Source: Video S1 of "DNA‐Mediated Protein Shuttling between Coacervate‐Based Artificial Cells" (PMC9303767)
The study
The authors build cell-free artificial cells, coacervate droplets of charged amylose coated with a terpolymer, and test whether single-stranded DNA strands can control where DNA-tagged proteins are located.

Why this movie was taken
Two droplet populations are mixed. One was loaded with His-tagged eYFP carrying a 12-nt DNA handle paired to an uptake (UPT) strand; the other contains NTA-amylose with Ni2+. A REL strand, complementary to UPT, is added; its exact time of addition relative to the first frame is not stated. Single confocal view; the grey signal is presumably eYFP fluorescence. Dashed circles are drawn annotations: blue/teal presumably marks the eYFP-loaded population and red the NTA-amylose population, as in the paper's figure colours. Other droplets are unmarked. Printed clock 00:00 to 10:00, probably min:s (units not printed). Scale bar 20 µm.

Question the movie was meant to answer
Does eYFP fluorescence in droplets of each population change over time in the presence of the REL strand, and if so when and where?

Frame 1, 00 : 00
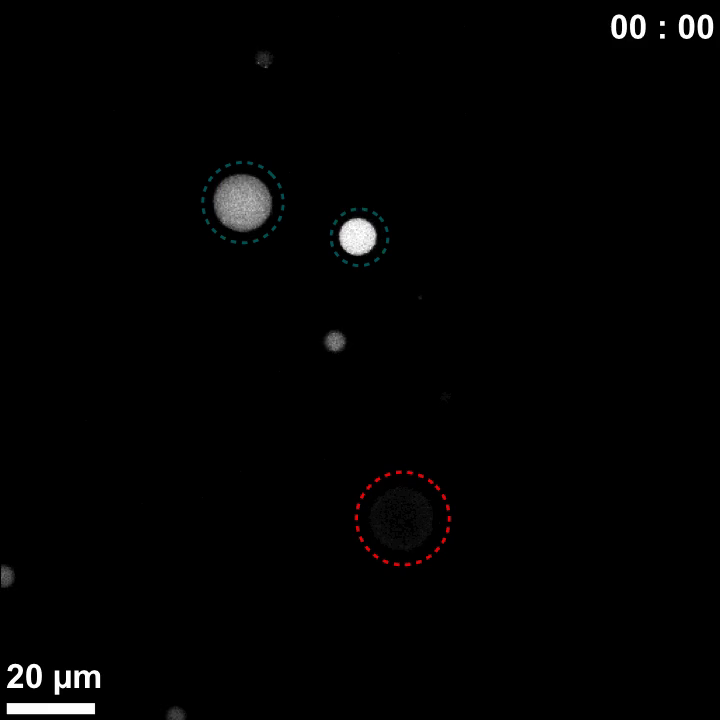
The system is a mixed community of artificial cells: coacervate droplets condensed from oppositely charged amylose and coated with a terpolymer membrane. In related coacervates, a 12-base handle on a fluorescent protein pairs with a longer UPT strand, whose added negative charge drives uptake, and a REL strand complementary to UPT triggers release (PMC7619699). UPT is therefore probably the anchor holding eYFP in these senders. Freed eYFP could cross the coat, diffuse through the medium and be caught in the second population, where Ni2+-NTA on amylose binds its His-tag. The experiment probes whether a DNA signal can move a protein from sender to receiver this way.

At this point eYFP is concentrated in the two marked senders, about 12.5 and 8 µm across. It fills their interiors rather than collecting at the rim, consistent with binding throughout the coacervate, and is slightly stronger toward the centre of the larger one. The smaller sender is brighter, close to display maximum, so loading, or loss already under way, differs between droplets. The marked receiver, about 15 µm across, is faint, and its outer zone is about twice as bright as its centre. Plain background would not give that pattern, so its outer Ni2+-NTA sites have probably begun to catch eYFP. This is therefore probably not a true pre-release state.

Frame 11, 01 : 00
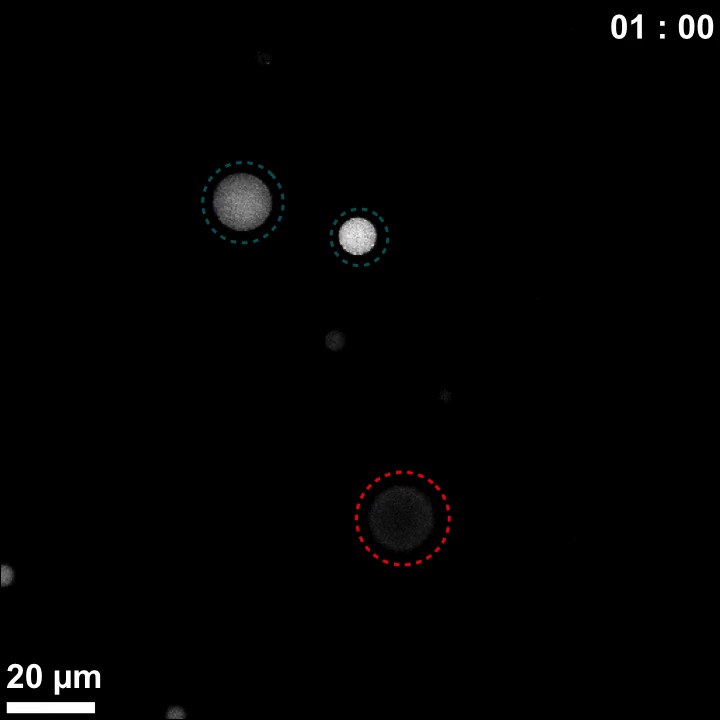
The senders are now losing eYFP while the receiver gains it, as expected if REL is removing UPT from the protein's handle and freeing it. The larger sender loses about a quarter of its signal and the smaller about a sixth, an underestimate because it began near display maximum. Neither shrinks, so cargo is leaving rather than the coacervates dissolving. The larger sender's outer zone fades more than its centre, so escape runs ahead of internal mixing there; REL entering from outside, or slow movement of bound protein outward, could cause this. Two small unmarked droplets, one between the populations and one beyond the larger sender, lose about three quarters of theirs. That fits small senders emptying faster through their higher surface-to-volume ratio, though their loading is unknown.

The receiver more than doubles its signal and stays clearly brighter near its surface than at its centre, as if Ni2+-NTA captures the His-tag from the outside inward. Two unmarked droplets at the field edge brighten by about a fifth, so they are probably receivers too. Bleaching may contribute to sender dimming but cannot explain these gains. The display clips the medium to black, so it cannot report how much free eYFP is present. Free protein should diffuse across these tens of micrometres within seconds to tens of seconds, so transit alone is unlikely to limit transfer.

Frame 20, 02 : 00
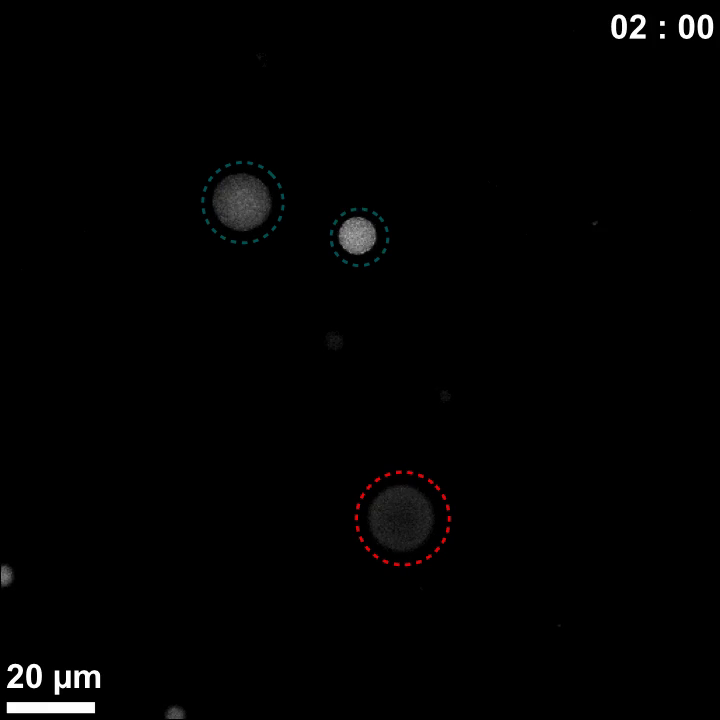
The senders keep releasing eYFP, each losing about 35% of its signal in this minute at nearly constant size, as expected if REL is still pairing with UPT. Fractional loss is somewhat faster than in the first minute, which suggests that REL was still arriving or penetrating. The larger sender's outer zone stays ahead of its centre in emptying, now by a wider margin than at the start. The two marked senders do not differ in fractional loss here, so size alone does not set the rate; loading and REL access may matter too. The unmarked droplet between the populations, only about 4 µm across, has lost some 85% of its starting signal, so the smallest probable senders still empty first.

The receiver gains by about half and now holds nearly four times its starting signal. Its centre is still about a quarter dimmer than its periphery but is catching up, so captured eYFP is working inward. In similar coacervates, His-tagged sfGFP bound to Ni2+-NTA amylose stays mobile but diffuses slowly, at about 0.08 µm²/s (PMC7722712). Filling a droplet this size would then take a minute or more, enough to explain the lag. The receiver's gain is smaller than the senders' combined loss, probably because released protein also enters the medium and other droplets.

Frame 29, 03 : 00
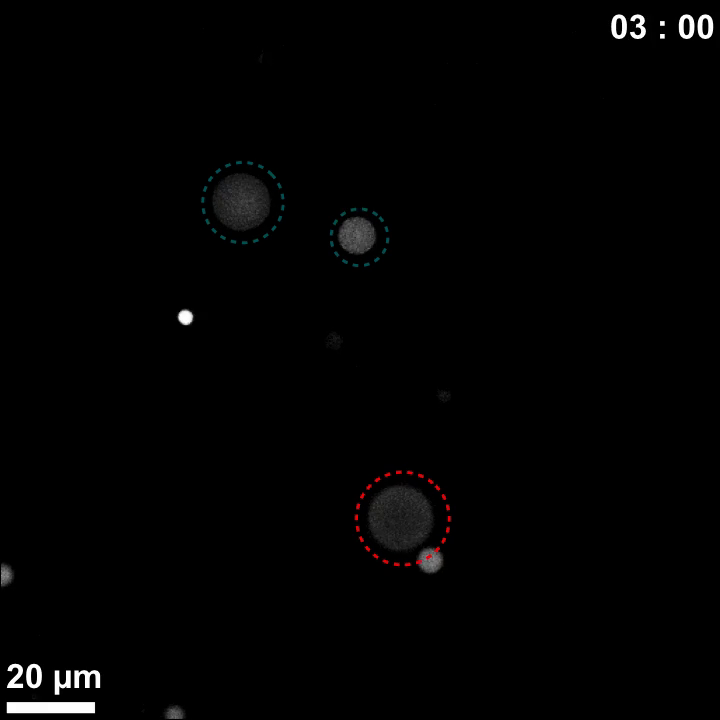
The senders keep unloading eYFP, and the larger one has fallen most of the way toward the receiver's level. Each loses more than a third of its signal over this minute at nearly constant size, which fits continuing removal of UPT by REL. The larger sender's profile is now at its steepest, with the centre over 40% brighter than the outer zone, so protein is still leaving the periphery faster than the core replaces it. The receiver brightens by almost a quarter, and its centre narrows the gap but remains about a sixth dimmer than its periphery. Two unmarked droplets at the field edge also keep brightening, so they are probably receivers, and their gain argues against bleaching as the main cause of sender loss.

Two more artificial cells have entered the confocal plane, probably by settling or drifting. One, about 5 µm across and roughly three times as bright as the receiver, sits beside it from 02:30. It has moved closer by 03:00, but a dark gap of about 2 µm still separates them in this plane, so the frames do not test whether the coats resist fusion. The other, about 3.5 µm across, appears at 03:00 and is far brighter than any neighbour. It could be a sender still holding its load or a small receiver packed with eYFP; one frame cannot distinguish these.

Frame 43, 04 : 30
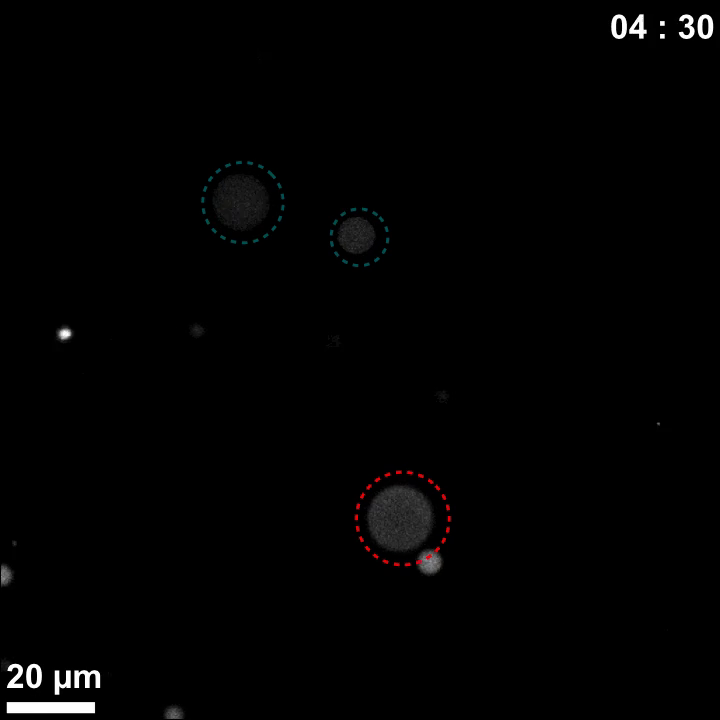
Possession of eYFP has now switched for both marked pairs: the receiver overtakes the larger sender around 03:20 and the smaller one just after 04:00. Simple leakage and equal partitioning would only bring similar droplets level, so these crossovers point to selective retention in the receiver, probably Ni2+-NTA binding the His-tag, while senders stripped of UPT lose their hold. The smaller sender loses over half its signal in this interval and the larger nearly half, both at constant size, a modest advantage for the smaller droplet that fits its higher surface-to-volume ratio. The larger sender's bright core becomes less pronounced, as expected when internal mixing catches up with a slowing escape. The receiver gains about 30%. Its centre is still slightly dimmer than its periphery, so captured protein is reaching the core but has not fully evened out.

The small droplet beside the receiver holds a steady bright signal while senders fade, so it is probably another receiver that filled before entering view. The very bright droplet is replaced by 03:30 with a faint one about 2 µm away, which then persists. It probably settled below the plane, although very fast release cannot be excluded. A similar bright droplet appears elsewhere at 04:30 while that faint one remains, so it is probably a different arrival.

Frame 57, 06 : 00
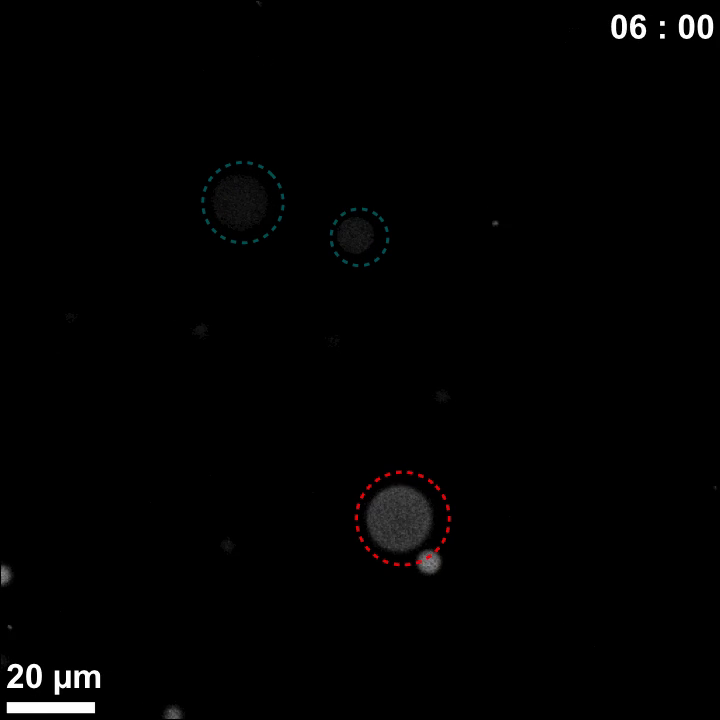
The handover of eYFP widens: by 06:00 the receiver holds over two and a half times the signal of the smaller sender and more than three times that of the larger. The larger sender loses less at each step, as expected when little UPT-anchored cargo is left, and the smaller one converges toward it from a very different load. This suggests that both are nearing a common low residue, perhaps weakly partitioned eYFP or handles still paired with UPT. Faint unmarked droplets also persist rather than vanish.

The receiver brightens by about another fifth and its centre comes within about 8% of its periphery, so binding sites remain free and the core is nearly level. Assuming spheres and a linear display, its gain is at least as large as what the two marked senders lost. Much of it may therefore come from eYFP already in the medium or from senders outside the plane. The small droplet beside it stays bright and steady, still consistent with a receiver filled earlier. The very bright droplet is gone by 05:00, and a faint one remains about 2 µm from its site, repeating the pattern seen after 03:00. Settling out of focus explains such a rapid change better than release at the marked senders' pace.

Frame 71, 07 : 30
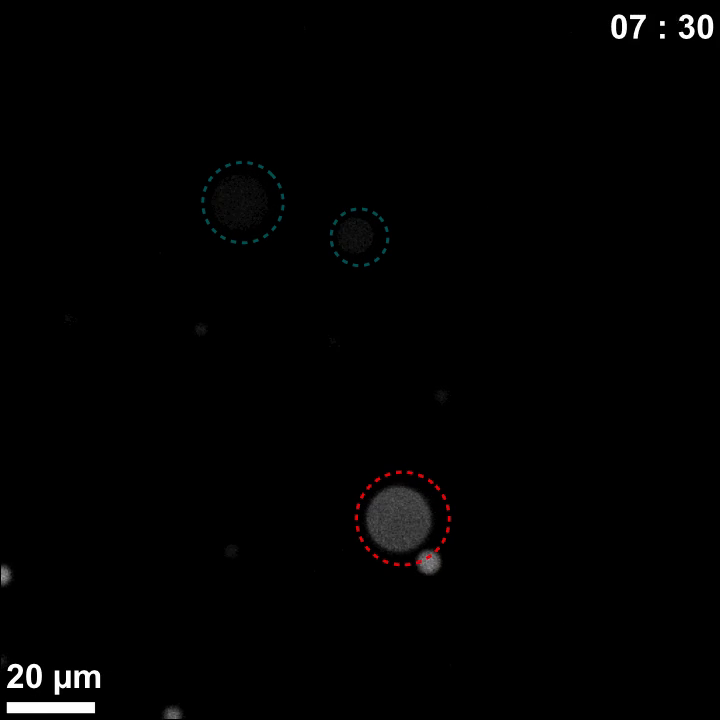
The senders have entered a slow tail while the receiver keeps collecting eYFP. Both marked senders lose about another third of their small remainder at little change in size, the smaller staying just above the larger. Their level at 06:00 was therefore not yet the floor I suggested. Slow pairing of REL with the remaining UPT, or slow escape of loosely held protein, could produce this tail. Ni2+-NTA probably helps by keeping free eYFP scarce in the medium, so little returns to the senders.

The receiver gains about another 16%, and its centre finally matches its periphery, so captured protein is now spread evenly through it. Assuming spheres and a linear display, this gain is about twice what the two marked senders lost. The receiver is probably drawing on protein released earlier into the medium, or on droplets outside the plane, and its sites are not yet full. The small droplet beside it shows no clear further gain, nor do the edge droplets that brightened earlier. They may already be near saturation or balanced with the medium. All these probable receivers keep their signal under the same illumination that accompanies sender fading, so bleaching remains a poor explanation for the contrast.

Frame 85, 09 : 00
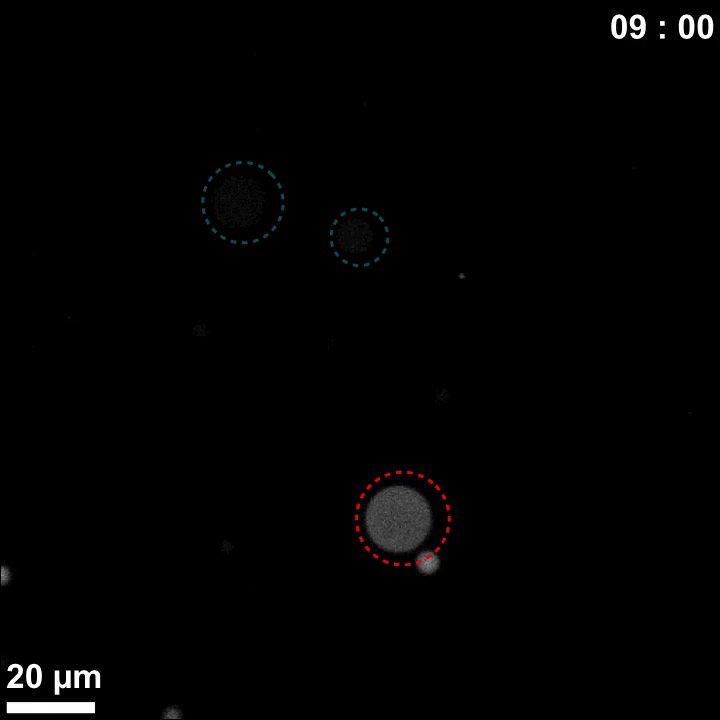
The senders approach their end state, but the receiver is still collecting eYFP. Both marked senders lose about a further fifth to a quarter and converge to a similar faint level, so most UPT-anchored protein has probably been freed. They remain visible, so the emptied coacervates persist. The faint remainder could be uncollected handles, weak nonspecific partitioning or background.

The marked receiver stays even and gains about 9%, more slowly than before but well beyond what the two senders gave up. Protein already free in the medium is a likely source, with out-of-plane senders another. Between 07:30 and 08:30 its small neighbour dims by about a tenth and its section narrows. The edge droplets and other faint small droplets dim at the same time, several by about a quarter. Such simultaneous dimming of small droplets, while the large receiver brightens, fits a slight focus shift away from low-lying droplets better than loss of captured eYFP or bleaching.

A bright particle about 1 µm across is prominent at 08:30 and much dimmer by 09:00, more like passage through the plane than release. A similar one drifted past the same region between 05:30 and 06:30, so this may be its return.

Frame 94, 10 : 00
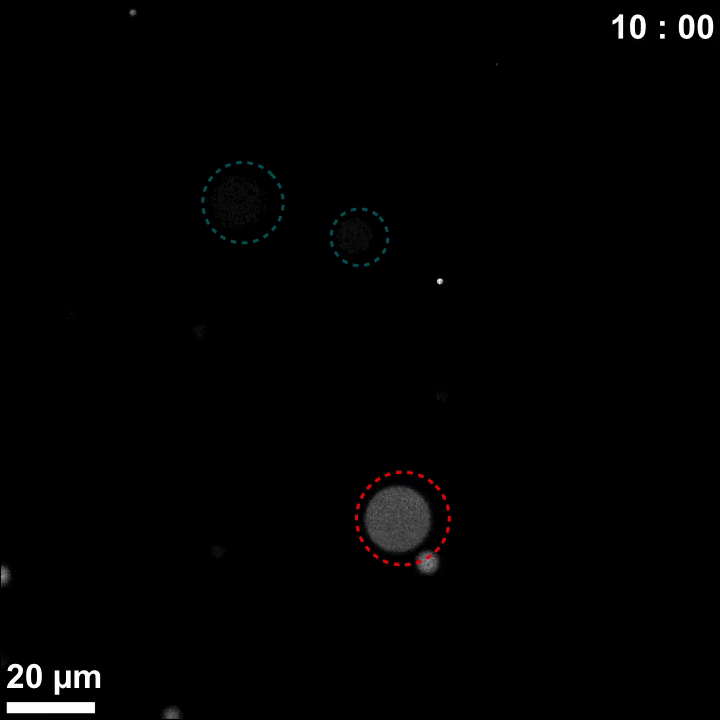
The community is close to settled but not static: eYFP is almost absent from the senders, and the receiver still gains about 6% in this last minute. Both marked senders fade only slightly and remain as faint, intact droplets, so little releasable protein is left. The receiver's gain far exceeds what they lose now, so Ni2+-NTA is probably still capturing His-tagged eYFP from a pool in the medium or from senders outside the plane. At the end it is even throughout and over seven times brighter than either sender.

Its small neighbour remains separate and, like the edge droplets, regains a little signal, as expected if the earlier dimming was a focus change rather than loss of protein.

The micrometre-sized particle brightens again while moving about 5 µm, so its earlier fading was probably movement out of focus rather than release. It could be a tiny, densely filled receiver or an eYFP aggregate.

Over ten minutes, the opposite changes in senders and receiver support redistribution of eYFP between populations. Attributing release to REL and capture to Ni2+-NTA still needs controls lacking each, which this view does not include.

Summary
This community of terpolymer-coated amylose coacervates appears to pass a protein from one population to another. UPT paired to eYFP's DNA handle probably anchors the protein in the senders by adding negative charge. REL should pair with UPT and free eYFP, as in related coacervates (PMC7619699). Freed protein would then cross the coat, diffuse, and bind Ni2+-NTA in receivers through its His-tag.

At 00:00 the two marked senders are bright and the marked receiver is faint, its outer zone already about twice as bright as its centre, so transfer had probably begun. By 02:00 the larger sender has lost about half its signal and the receiver has gained nearly fourfold, both without a marked size change. Senders empty somewhat edge-first until about 03:00, while the receiver fills from its edge inward. The receiver overtakes the larger sender around 03:20 and the smaller just after 04:00. The senders then fade in a slow tail to 10:00, when they are faint but intact. The receiver becomes even by about 07:30 and keeps rising, ever more slowly, to the last frame, ending about nine times brighter than at the start.

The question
The movie clearly shows that eYFP fluorescence changes in opposite directions: it falls in both marked senders and rises in the marked receiver throughout. The frames at 00:00, 02:00 and 04:30 show most of the sender loss; 07:30 and 10:00 show the senders near their floor while the receiver still gains. Bleaching could add to sender loss but cannot explain receiver gain, and two unmarked edge droplets also brightened over the first three minutes.

The answer is only partial for cause and timing. REL's addition time is unknown, no control lacks REL or Ni2+, and eYFP is not traced between individual droplets. Only two senders and one receiver are marked. The smaller sender starts near display maximum, so its early loss is underestimated, and the medium is clipped to black, so free eYFP is not measured. Small droplets dim together around 08:00–08:30, probably through a focus shift.

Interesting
1. Release appears to run from the outside in and to be quicker in the smallest droplets. The larger sender's centre went from about 1.2 to 1.4 times its outer zone by 03:00 and then evened out. Two unmarked droplets of about 3–4 µm lost some 75% in the first minute, against about 26% in the larger sender, though the two marked senders differed little. REL entry or escape of freed protein may set the pace. Confidence is moderate, given few droplets and uncertain identities. Test: measure decay and radial profiles across many sizes with labelled REL.

2. Receivers fill from the outside inward. The marked receiver's centre had about half its periphery's signal at 00:00, three quarters at 02:00 and nearly all by 07:30. In similar droplets, Ni2+-NTA-bound sfGFP-His diffuses at about 0.08 µm²/s (PMC7722712), giving one to two minutes to cross this radius; continuing supply could prolong the lag. Confidence is moderate to high for the pattern, from one droplet. Test: vary NTA density and compare radial profiles with FRAP.

3. The receiver kept gaining after the marked senders were nearly empty. From 06:00 to 10:00 its estimated gain was roughly three times their combined loss, assuming spheres and a linear display. Earlier released eYFP in the medium, or senders outside the plane, probably supplied it. The late gain is clear; its source is a guess. Test: image the whole volume with an unclipped background and a separate dye for each population.

